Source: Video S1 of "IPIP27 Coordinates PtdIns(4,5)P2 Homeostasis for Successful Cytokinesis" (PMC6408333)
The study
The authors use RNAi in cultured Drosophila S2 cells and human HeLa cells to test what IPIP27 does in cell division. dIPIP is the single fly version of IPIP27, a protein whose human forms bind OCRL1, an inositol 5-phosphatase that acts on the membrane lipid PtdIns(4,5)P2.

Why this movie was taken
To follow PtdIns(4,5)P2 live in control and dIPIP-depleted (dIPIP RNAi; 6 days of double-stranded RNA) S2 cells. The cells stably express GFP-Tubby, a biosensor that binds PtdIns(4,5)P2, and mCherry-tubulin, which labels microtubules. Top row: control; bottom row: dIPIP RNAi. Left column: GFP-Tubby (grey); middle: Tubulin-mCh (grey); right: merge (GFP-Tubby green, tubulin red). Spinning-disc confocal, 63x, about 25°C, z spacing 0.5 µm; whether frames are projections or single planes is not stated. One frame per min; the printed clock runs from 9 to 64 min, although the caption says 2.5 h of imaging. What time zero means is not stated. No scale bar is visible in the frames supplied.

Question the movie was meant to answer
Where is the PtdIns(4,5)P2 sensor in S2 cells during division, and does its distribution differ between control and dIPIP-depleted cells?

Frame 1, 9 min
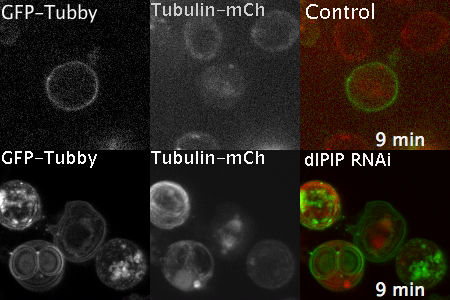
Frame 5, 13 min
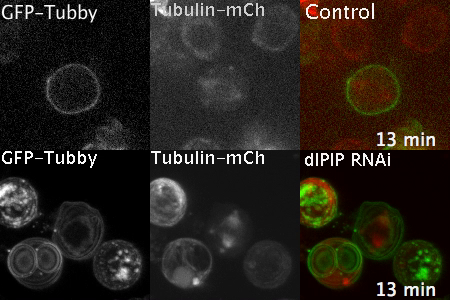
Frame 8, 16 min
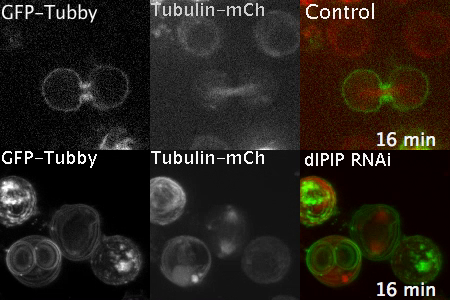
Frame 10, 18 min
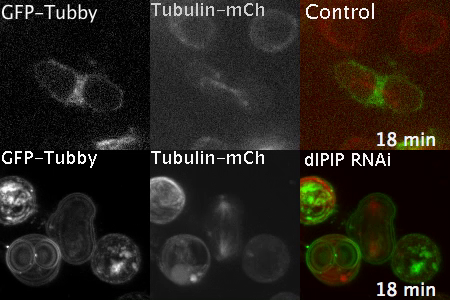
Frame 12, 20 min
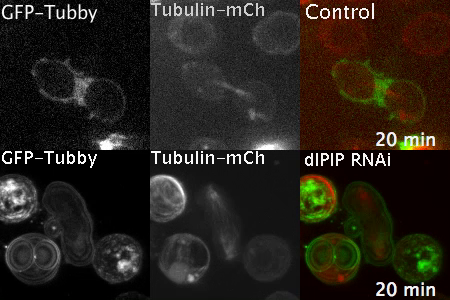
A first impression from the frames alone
Layered internal sensor appears to give way to spots as the cell leaves mitosis. Frames: continuous nested contours surround the spindle zone at 9-16 min and bend with the elongating cell at 18-21 min. Arc-like inner contours are still suggested in the upper body at 34 min, but at 37-44 min it shows separate small spots instead. Non-dividing neighbours carry clumps. Inference: one pool of misplaced PtdIns(4,5)P2 membrane might be sheet-like in mitosis and vesicular or clumped in interphase, so the neighbours' clumps and the dividing cell's layers could be two states of one compartment.

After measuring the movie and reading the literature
Apparent inner membrane layers are probably stacked slices
In one dividing fly cell the nested rings that seem to turn into spots are probably mostly outlines of the cell surface from several focal heights merged into one picture, and because the cell body was lost from view between the two appearances the movie does not show one internal membrane changing form.

The test my explanation most needed came out against it. If the nested rings are focal-plane outlines moving with focus, rings in separate objects should jitter together. Over frames 1-13 they do not: the two vacuole rings correlate at 0.95 raw but -0.56 once the trend is removed, and vacuole against cell edge falls from 0.80-0.85 to about 0-0.2. A shared slow drift remains possible; frame-to-frame focus coupling is not shown. The original z planes cannot be read.

The first reader saw layers of PtdIns(4,5)P2 sensor in one dIPIP-depleted S2 cell, then spots, and suggested one membrane pool changing form. Layers are there: two or more contours in 132 of 192 sector-frames. Patches appear in the upper body from about frame 27. The conversion is not: the upper-body GFP window reads zero at frames 16-18 and recovers only at frame 26, and arcs and patches coexist afterwards. So 0 of 1 cells was followed through it. My line-versus-spot scores failed on a visibly clumped neighbour and say nothing.

I still think merged focal planes are the likeliest source of the outer contours (about 70%). One non-dividing vacuolated neighbour has the same arcs, with rings inside 2 of 2 vacuoles that grow from near the centre while the vacuole edges hold still. A simulated stack gives roughly the observed radii, but with a tuned spacing about twice the stated 0.5 um. The control shows one contour and is probably a single plane, so the rows are not comparable. One dRab35+dIPIP cell in Fig. S6E has a single outline at metaphase. I withdraw blebs as support: the clearest has mainly one outline.

Late spots may partly be surface folds. In the one control cell edge-radius SD rises from 0.51-0.86 to 0.85-3.43 px, but outline width does not rise, and this was not tested in the depleted cell.

An irregular contour round the spindle zone is not explained by slices. Parallel ER layers there are known from EM of unperturbed S2 cells (PMC6003134); its identity here is untested. In worm embryos misplaced PI(4,5)P2 vesicles cluster at mitosis (PMC8523718). The source paper reports vacuoles, not this change. Nothing new is shown. Single-plane stacks with an ER marker would decide.

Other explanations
1. One misplaced PtdIns(4,5)P2 compartment, sheet-like in mitosis and vesicular in interphase (first reader). For: an inner perispindle contour exists, neighbours carry clumps, and my focus test failed. Against: layers also in a non-dividing cell; no conversion followed (0 of 1 cells); about 11 frames lost; no marker. About 7%.
2. Real layered internal membrane, such as ER, with no conversion to spots. For: EM of unperturbed S2 cells shows 2-3, up to 7, parallel ER layers beside the metaphase spindle (PMC6003134); failed jitter test. Against: similar rings inside vacuole outlines and in a non-dividing cell; no ER marker. About 55% for the innermost contour alone, about 20% for the outer ones.
3. Late puncta are re-forming endosomal vacuoles. For: Fig. 3A marks vacuoles at 231-301 min. Against: hours later than these spots. About 35% as a contributor.
4. Vacuole swelling or internal vesicles, not focus, make the vacuole rings expand. For: the two vacuoles do not co-vary after detrending. Against: outer edges barely change in frames 1-13 and the same happens in both. About 20%.
5. Bleaching or saturation: neighbours stay bright; 31-95 saturated pixels in sampled frames, label text included. Unlikely.

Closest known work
PMC6408333 (source, opened): PtdIns(4,5)P2 vacuoles in dIPIP-depleted cells, same movie; no layers or conversion.
Nearest for the layers, PMC6003134 (opened): EM of mitotic S2 cells with parallel ER layers beside spindles; same cell type and place, no PtdIns(4,5)P2, no depletion.
Nearest for the idea, PMC8523718 (opened): C. elegans embryos lacking PDZD-8/TEX-2 and PtdIns(4,5)P2 phosphatases; PI(4,5)P2 vesicles cluster at the periphery on entering mitosis and persist through cytokinesis, without becoming sheets.
PMC5656325 (not opened, abstract opening only): dOCRL mutant hemocytes.
Left as new: nothing shown; only the untested possibility that the inner contour carries PtdIns(4,5)P2.

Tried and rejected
Frame-to-frame focus-jitter test: came out against me. Blob/ridge and skeleton scores failed their positive control. Peak-picked ring heights over all frames: left-right correlation -0.32 (48 frames), 0.47 (first 20), noisy because different rings were picked. Control outline width: no increase, so no support for ruffling; only edge-radius SD changed, and its centre was refitted each frame. Fitting the dividing cell to one sphere is approximate; it is not round. Not runnable: reading the z planes, and following the upper body through frames 15-25.

